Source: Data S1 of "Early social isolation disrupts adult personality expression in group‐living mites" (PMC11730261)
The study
The authors rear plant-inhabiting predatory mites, Phytoseiulus persimilis, from hatching to the early deutonymph stage either alone or with conspecifics, mate them, and film the adult females in groups to measure movement and spacing, and how repeatable these are within individuals.

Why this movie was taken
It demonstrates the video tracking. Six adult females, each marked with a differently coloured water-colour dot on the dorsal shield, are in an acrylic arena (28 × 15 mm) edged with moist tissue paper and scattered with spider mite eggs as prey. Seen from above with a digital microscope; single panel. Coloured lines are tracks drawn by the software AnimalTA, one colour per mite. The dark grid on the arena is not explained. Assays were filmed for 5 min after 5 min of acclimatization, with analysis set at 15 frames/s; the part shown and the playback speed are not stated, nor are the females' rearing histories. No clock or scale bar.

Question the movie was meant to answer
Can each mite in a group be followed individually, and how does each move and position itself relative to the others?

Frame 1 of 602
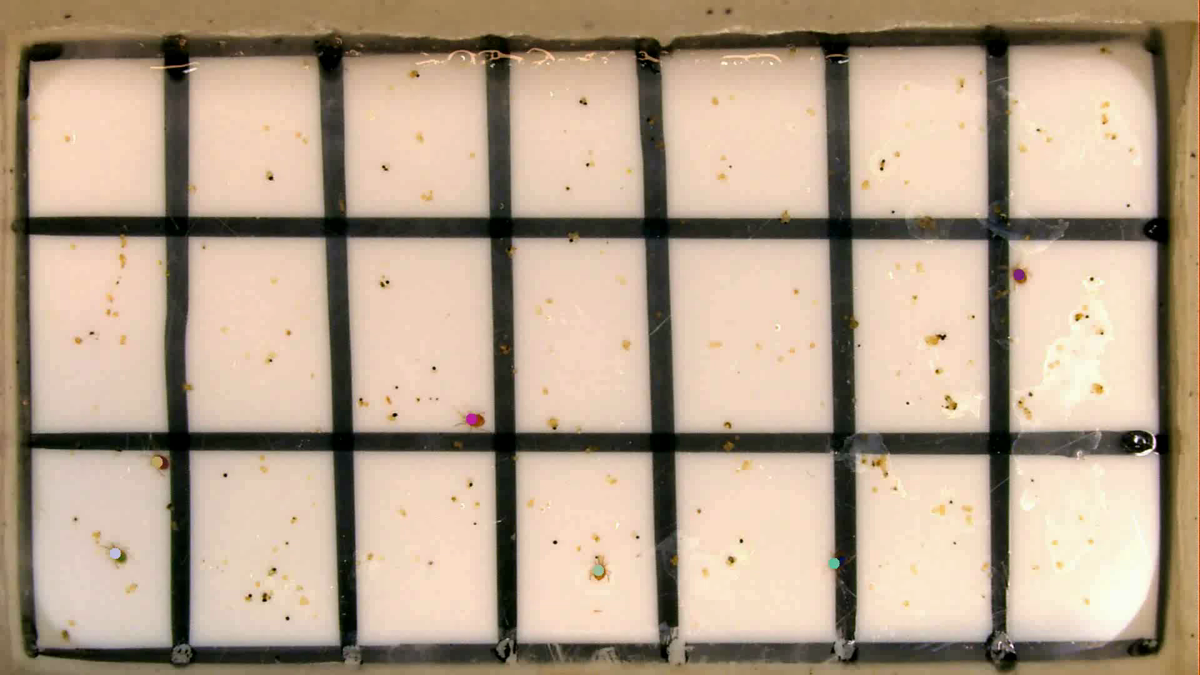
Six adult female *Phytoseiulus persimilis* share a walled-in patch of prey. These predatory mites are about half a millimetre long and eyeless. From other work, they walk on three pairs of legs and hold the long first pair forward as feelers, detecting prey and other mites by touch and chemical cues. They eat spider mites, including the eggs, which they pierce and suck dry. Because spider mite colonies are clumped, predators often meet on the same patch, so each female must balance searching and feeding against approaching, tolerating or avoiding her neighbours. The experiment asks whether early life alone or in company shapes that balance, and whether individuals behave consistently; this requires keeping each identity, hence the markers over the dorsal shields.

At this moment the females are dispersed rather than gathered in one group. Two are only about 2.5 mm apart near one short end, judging from the arena's length; the others are some 5 mm or more from their nearest neighbour, and none touch. The enlarged female has an orange-brown, rounded body with slender legs reaching out at one end, probably her front. Pale to amber grains, probably including prey eggs, lie scattered throughout, so food seems widely available. No tracks have built up yet, so one frame cannot show who is walking, feeding or resting.

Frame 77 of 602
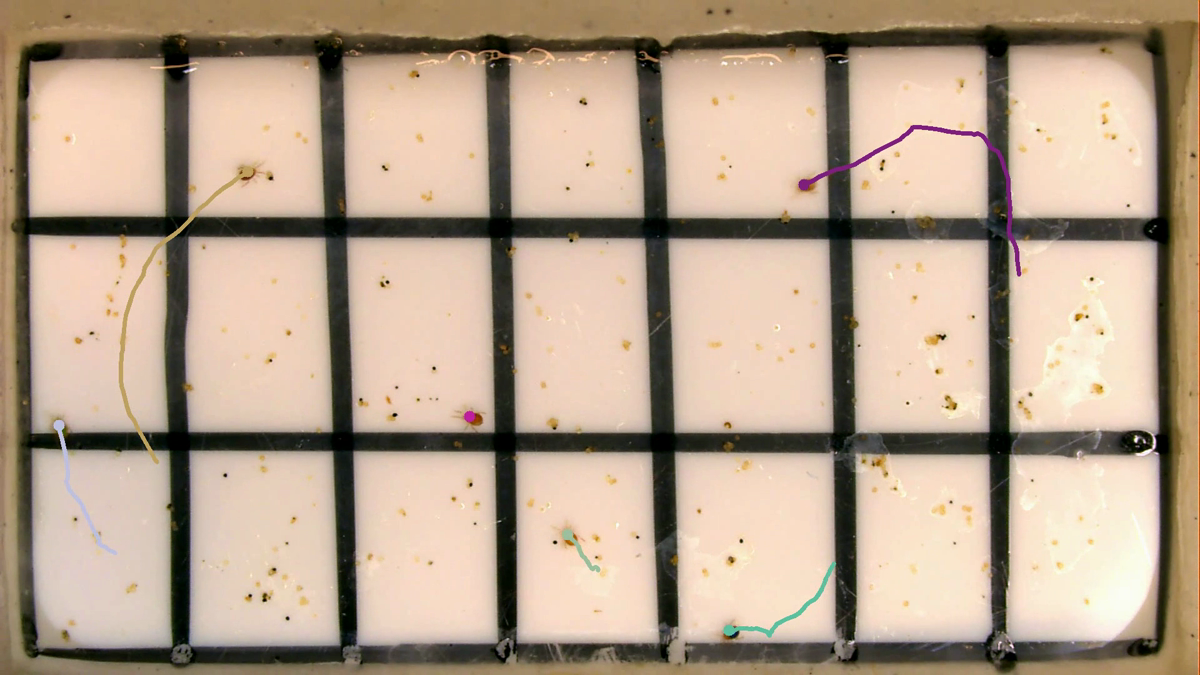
The six females have split into walkers and a sitter, so each is now balancing search, feeding and rest differently. Two walked fast, about 8 mm each. One curved along the row of grains near a short end without stopping, though it lay within about a body length. Either she was sated, the grains were not eggs, or her forelegs missed them. She slowed only at the end, beside another dark grain, which she may be examining. The other kept a steady pace through a wide bend.

A third female reached the long edge, slowed and turned along it, probably on meeting the wet barrier. The female near the short end crept about 3.5 mm, while a central one set off only midway. The sixth stayed put, compatible with feeding, digestion or rest.

The close pair is now nearly 8 mm apart, mostly because the faster one left. No contacts are visible, so this separation need not mean avoidance.

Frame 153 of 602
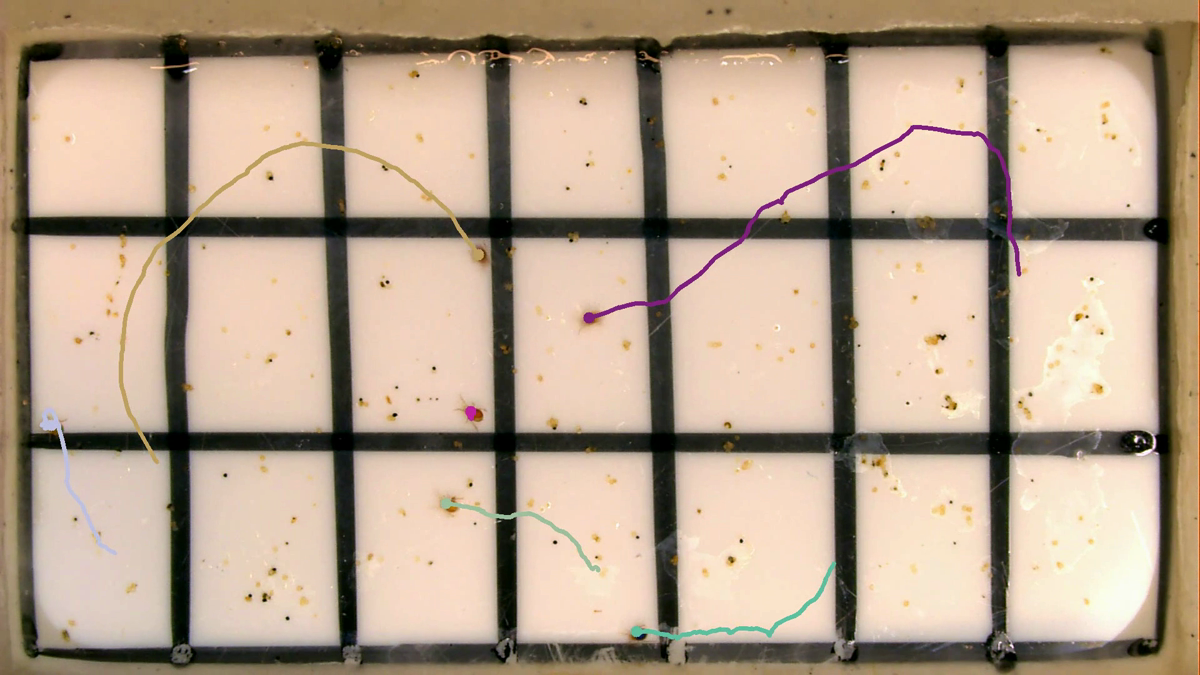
Three walkers have converged on the sitter, so four of the six females now share the middle of the patch. The sitter barely shifts, consistent with feeding, digesting or resting. The central walker, slowing partway, comes within about 2.3 mm of her; the two far-ranging females close from about 8 and 10 mm to about 4 mm. All remain well beyond touch. Shared odour cues could contribute, but these eyeless mites could also converge by chance along separate search paths.

Walking is intermittent. One far-ranging female almost stops beside a grain, leaving a small kink in her track, then speeds into the centre; a brief prey inspection is plausible, but too short to suggest a full meal. The other moved slowly away from her dark grain before accelerating, so any inspection suggested earlier was brief.

Another female keeps following the wet edge for about 2.3 mm, which supports barrier-guided walking. The female at the short edge has nearly stopped, making only small local movements.

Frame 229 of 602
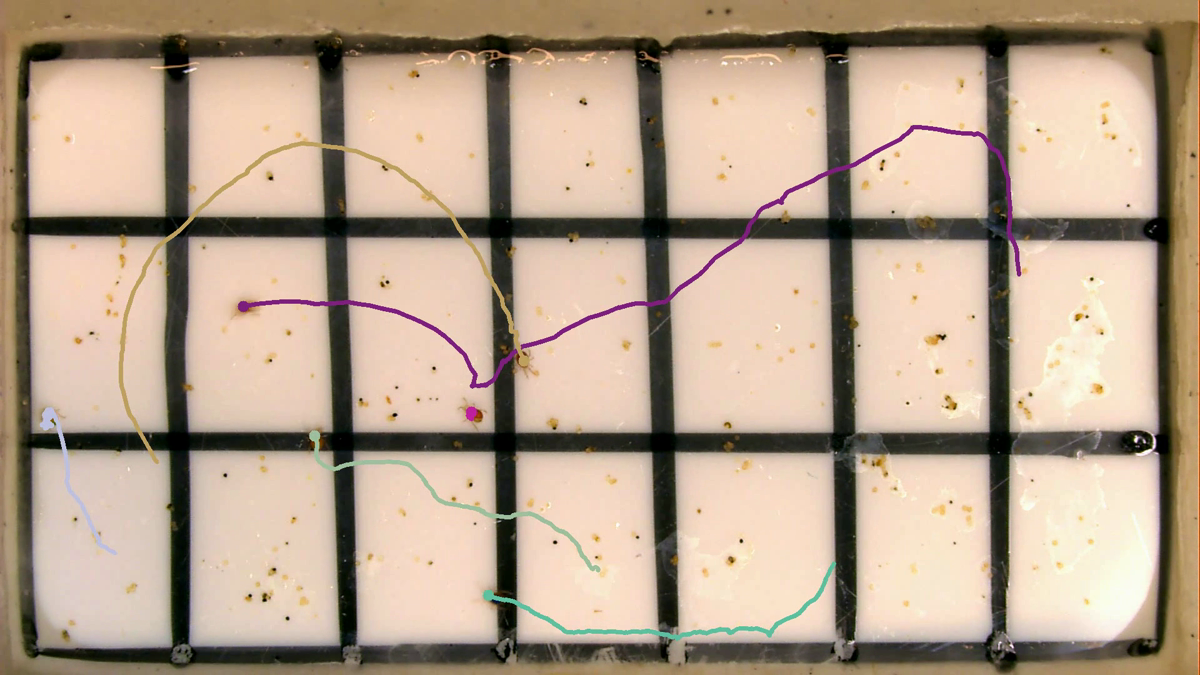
The convergence has broken up after two close encounters, and in both the same female is the one to leave. She had slowed at a cluster of grains when the other far-ranging walker came on from behind, closing from about 1.7 to 0.76 mm. She then walked off ahead while the newcomer all but stopped, so one female may have displaced the other from the grains, though she could simply have finished probing them.

Her new course takes her to about 0.8 mm from the sitter. She halts there with her forelegs pointing at the sitter, their tips within roughly 0.15 mm of the sitter's legs; touch is likely but isn't resolved. She turns back sharply and runs, faster than on her way in, ending some 6 mm away. That fits withdrawal on detecting the sitter, though a spontaneous turn can't be excluded. The sitter shifts her legs but stays put and gives no chase.

The second far-ranging female creeps on to a nearby grain, about 1.8 mm from the sitter, possibly probing prey. The central walker passes the sitter at about 2 mm, then slows and turns about 4 mm from her.

The edge follower leaves the wet barrier for the interior, so her wall-following was temporary. The female at the short edge remains almost still.

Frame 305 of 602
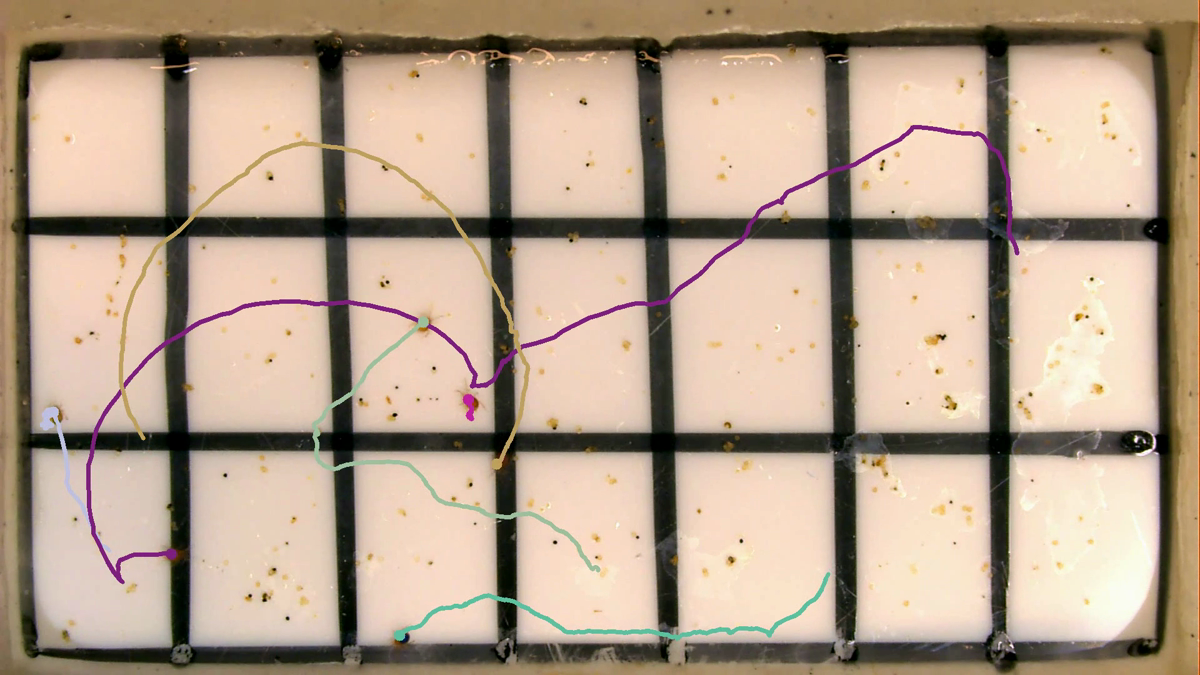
The sitter ends her long stillness as a neighbour walks past. The second far-ranging female stays at her grain for over half the interval, long enough for probing or some feeding, then leaves and passes the sitter at about 1.3 mm. The sitter's first small steps come as this neighbour sets off and draws level, and she keeps edging forward afterwards, about 0.3 mm in all. Odour or vibration from the passing mite could have roused her, but the coincidence is a single one, and a meal or rest may just have ended.

The female that turned back from the sitter keeps a steady, fast pace past the short-edge female, about 1.2 mm away, and neither visibly responds, so any cue sensed at that distance was too weak to change movement. She then brakes beside a grain, turns sharply and moves off with no neighbour near. A sharp turn by itself is therefore not evidence of avoidance; prey inspection can probably prompt one too.

The central walker, after almost stopping, heads off to about 2.2 mm from the sitter. The edge follower returns to the wet barrier and slows beside a dark grain, so her interior excursion was short. Around the sitter, spacing is loose again, without visible contact or chasing.

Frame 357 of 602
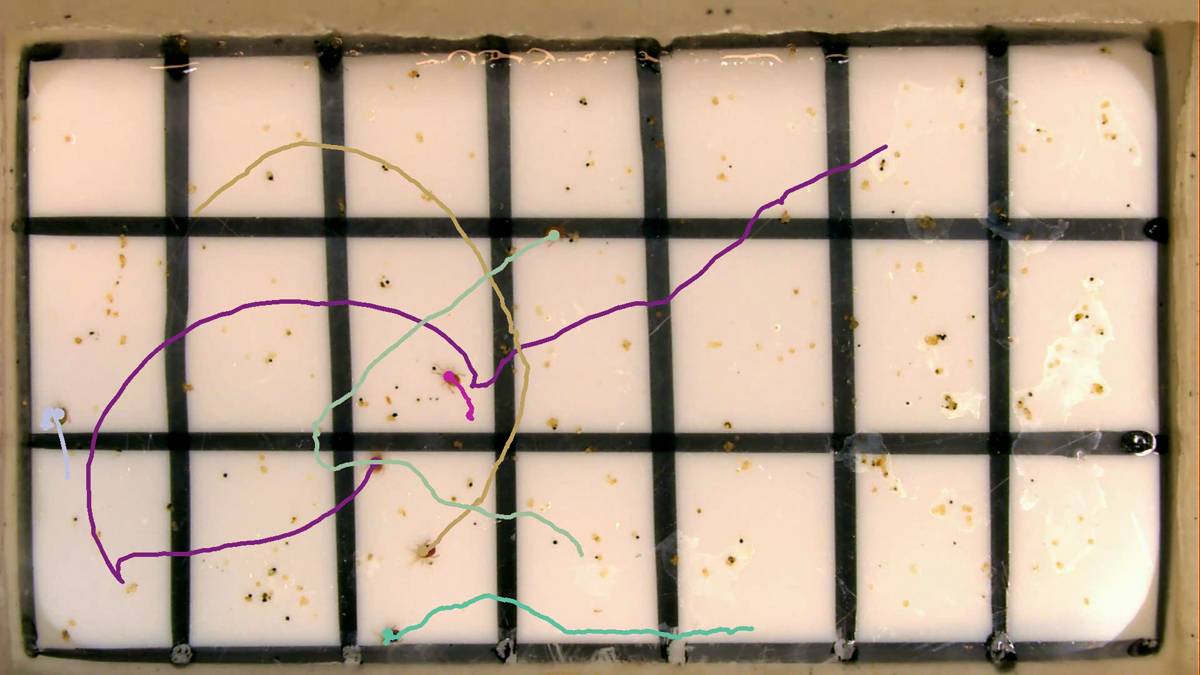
The sitter keeps creeping and is now steadily, if slowly, on the move: she covers about 0.7 mm, more than a body length, in small steps spread over the interval. The neighbour whose passing coincided with her start is walking away and no other comes close, so she no longer needs a nearby mite to keep her going. She may have finished a meal or rest, or be searching the ground nearby. Her earlier stillness was therefore a behavioural phase, not a sign that she couldn't walk.

The female that turned back from her walks a smooth curve of about 6 mm into the interior. She ends up 2.8 mm from the sitter, so any avoidance was brief. The other far-ranging female moves away from the sitter, spurts, then nearly stops by a grain, a possible prey inspection; these two walkers close from about 8 to 2.5 mm. The central walker leaves on an almost straight path and slows near another grain.

The short-edge female stays put and the edge follower shifts only about 0.3 mm at the barrier, compatible with feeding, drinking or rest. Loose spacing thus persists while neighbours change.

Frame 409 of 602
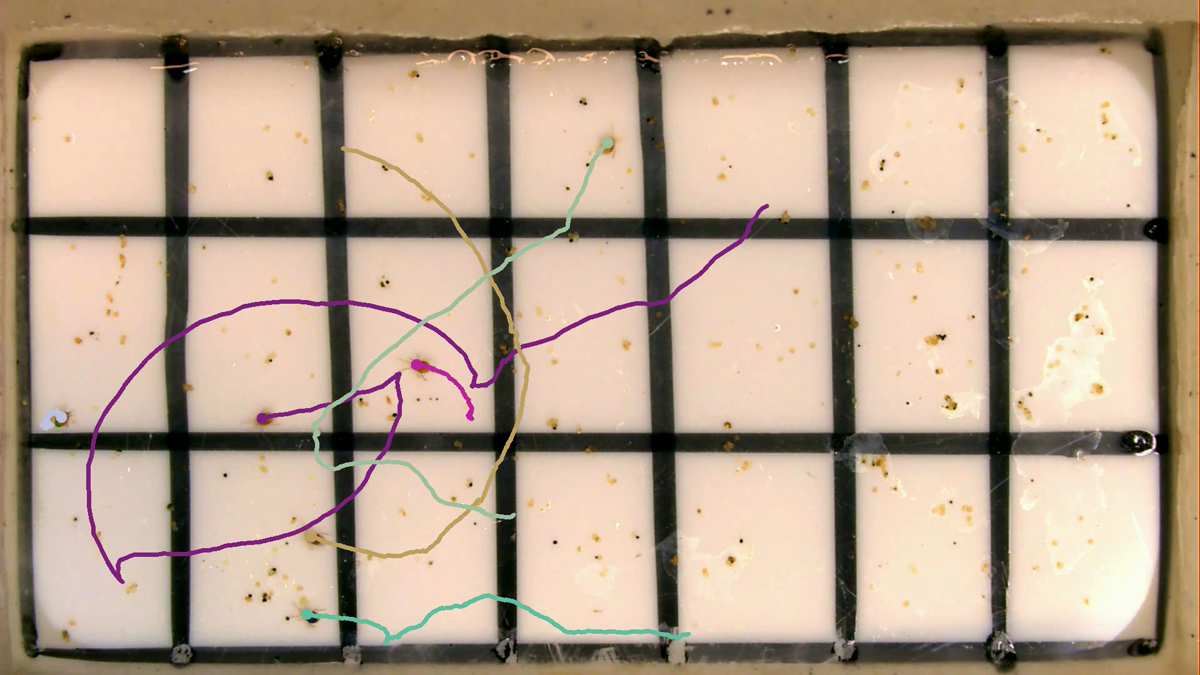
The female that turned back from the sitter has now done so again. She slows to a creep through a patch of grains, covering about 2 mm, and pauses on grain-free floor nearly alongside the sitter, about 0.9 mm between their markers. The sitter goes on edging forward with her forelegs stretched out, until a tip lies roughly 0.1 mm from the other's legs. Only then does the paused female wheel away and run, about four times faster than she came, ending about 4 mm off. Here the sitter's reach, rather than the other's approach, closes the last gap. Repetition with the same partner at nearly the same range strengthens the idea that foreleg touch or very short-range odour triggers withdrawal, although touch itself is not resolved. The sitter neither retreats nor gives chase and keeps creeping in the same direction.

Three others resume travel. The second far-ranging female leaves her grain slowly, then accelerates, while the central walker moves on and the edge follower leaves the barrier, slowing near a cluster of grains; these first and last come within about 1.8 mm of each other without any visible response. Their pauses were too short to suggest full meals. The short-edge female only turns on the spot.

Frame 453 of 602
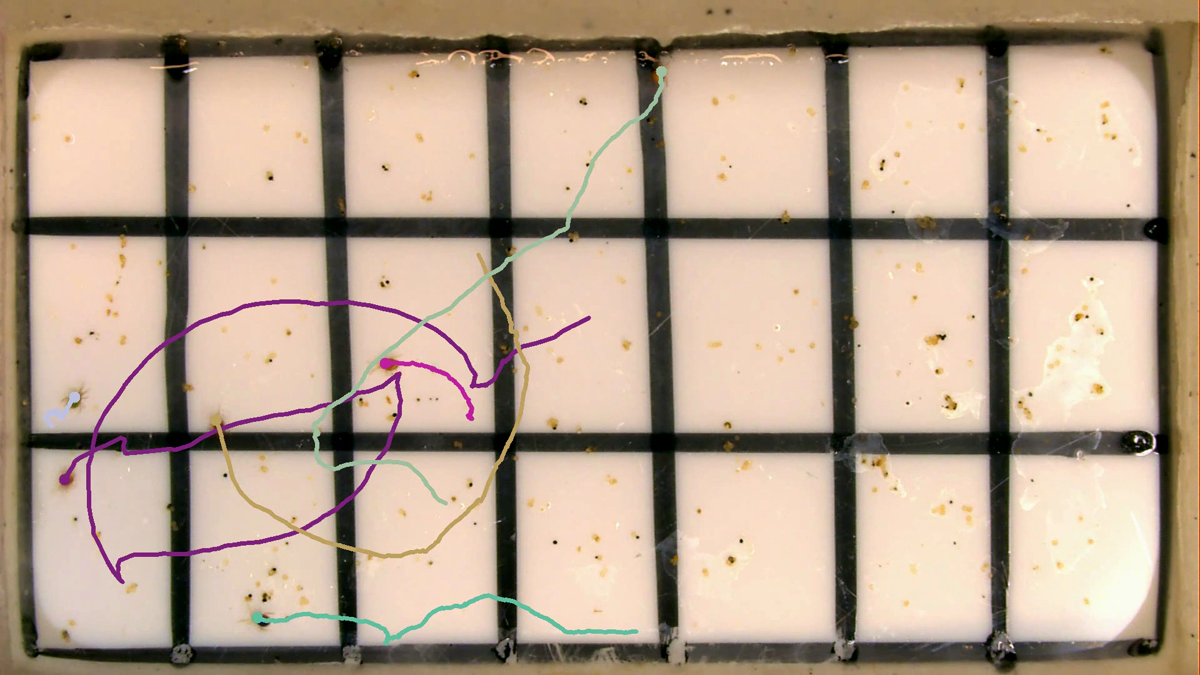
Slow local search now dominates, with only brief bursts of faster walking. After leaving the sitter, the withdrawing female covers about 3 mm quickly, almost halts about 1.7 mm from the short-edge female, then resumes at moderate speed and passes at roughly 1.3 mm. She does not reverse, as she did twice at about 0.8–0.9 mm from the sitter, consistent with a response that needs touch or very short-range cues. Her halt could be prey probing.

The short-edge female finally creeps about 0.5 mm with legs spread. She sets off while the walker is closing from about 3.5 to 2 mm, so touch did not rouse her, but odour or vibration from the approaching mite might have. The same walker had passed at a similar distance before without stirring her, so the end of a rest or meal is equally possible.

The sitter creeps about 0.8 mm past the walker's turning point without an obvious stop, hinting that no prey held her there. The edge follower searches slowly among grains, while the central walker slows toward the wet barrier. The second far-ranging female slows, then speeds up onto the withdrawing female's recent path; trail-following is unproven.

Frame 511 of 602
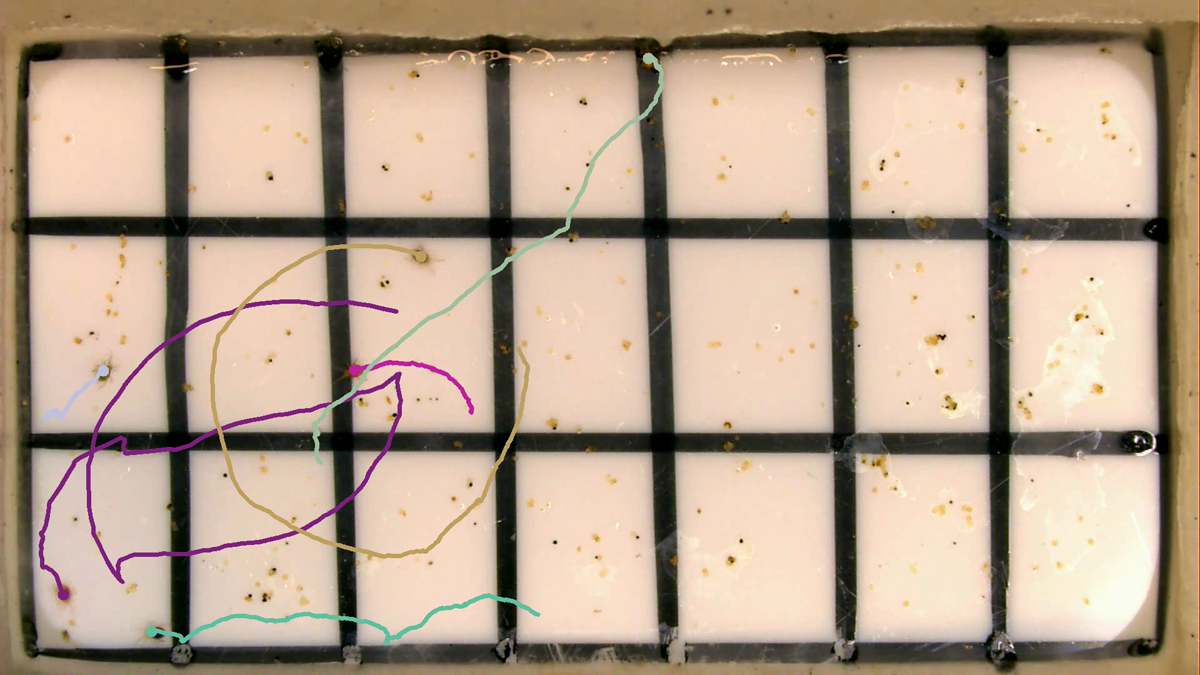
The females keep searching on their own courses, and slow local movement still dominates. The second far-ranging female is the exception, walking about 8 mm without a clear stop. She cuts straight across the withdrawing female's fresh path and keeps bending the same way, so trail-following now looks unlikely. Her nearly closed loop, some 8 mm across, suggests persistent turning, which would keep her within one part of the patch. The sitter lies inside it, but about 3 mm or more away, and need not be guiding her.

The withdrawing female slows almost to a halt near the short edge, creeps along it, then turns inward and speeds up, probably a barrier response since no neighbour is near. The edge follower leaves her grain cluster and returns to the wet edge. The two close from nearly 6 to 2.4 mm near the corner, perhaps merely guided by meeting walls.

The short-edge female creeps on for 1 mm toward grains, confirming that she is active again. The sitter creeps about 0.8 mm, slowing, while the central walker lingers at the barrier, resting, drinking or feeding.

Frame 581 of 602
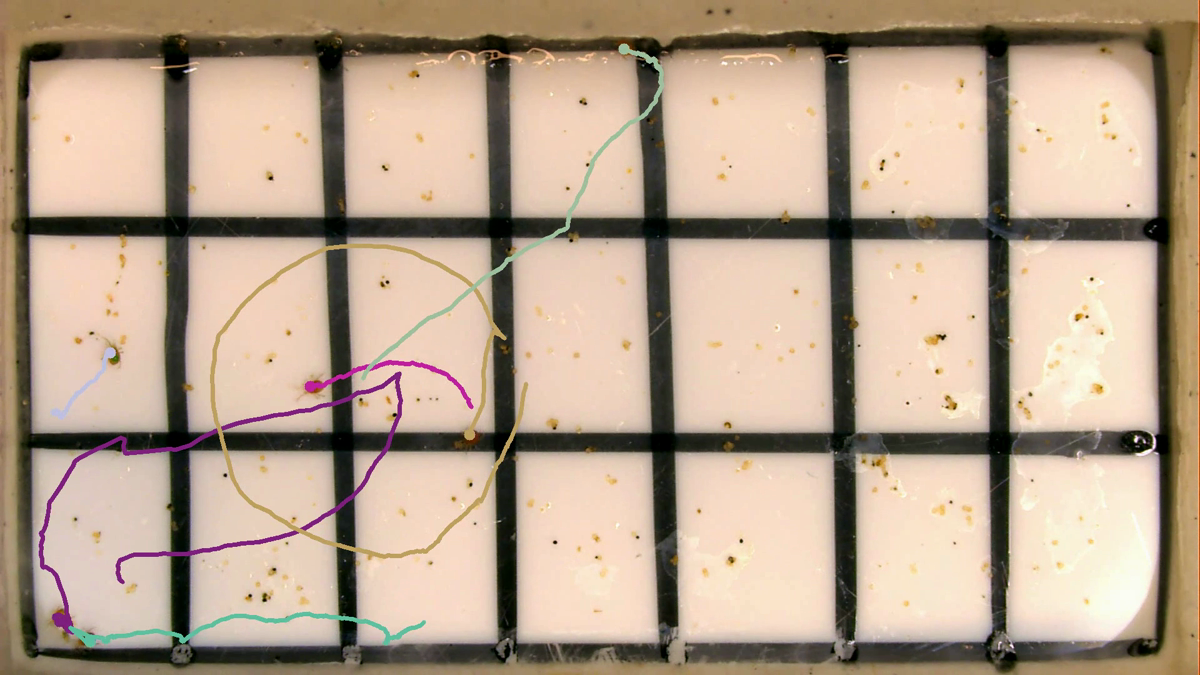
The walls have brought two females together in a corner, and so far neither flees. The withdrawing female walks to the corner and stops near a dark grain; her earlier inward turn did not take her back into the interior. The edge follower comes along the wet barrier and slows to a creep about 0.9 mm away. The withdrawing female then backs off some 0.4–0.5 mm and waits, but later moves back toward the grain, while the edge follower keeps creeping in until only about 0.8 mm separates them. The backing off may be mild avoidance or repositioning at the grain. Because this gap matches those of her two sharp withdrawals from the sitter, distance alone does not trigger a run; a stretched foreleg, the neighbour's heading or food at hand may decide it.

The second far-ranging female nearly halts by a cluster of grains, within about 0.3 mm of where she had stalled during her earlier encounter there. She doubles back on herself, then walks on, still bending the same way. Her circling has thus brought her back to the same food site, as local search should, though she does not stay long.

The short-edge female stops among grains, possibly feeding. The sitter creeps on about 1.2 mm, and the central walker inches along the barrier.

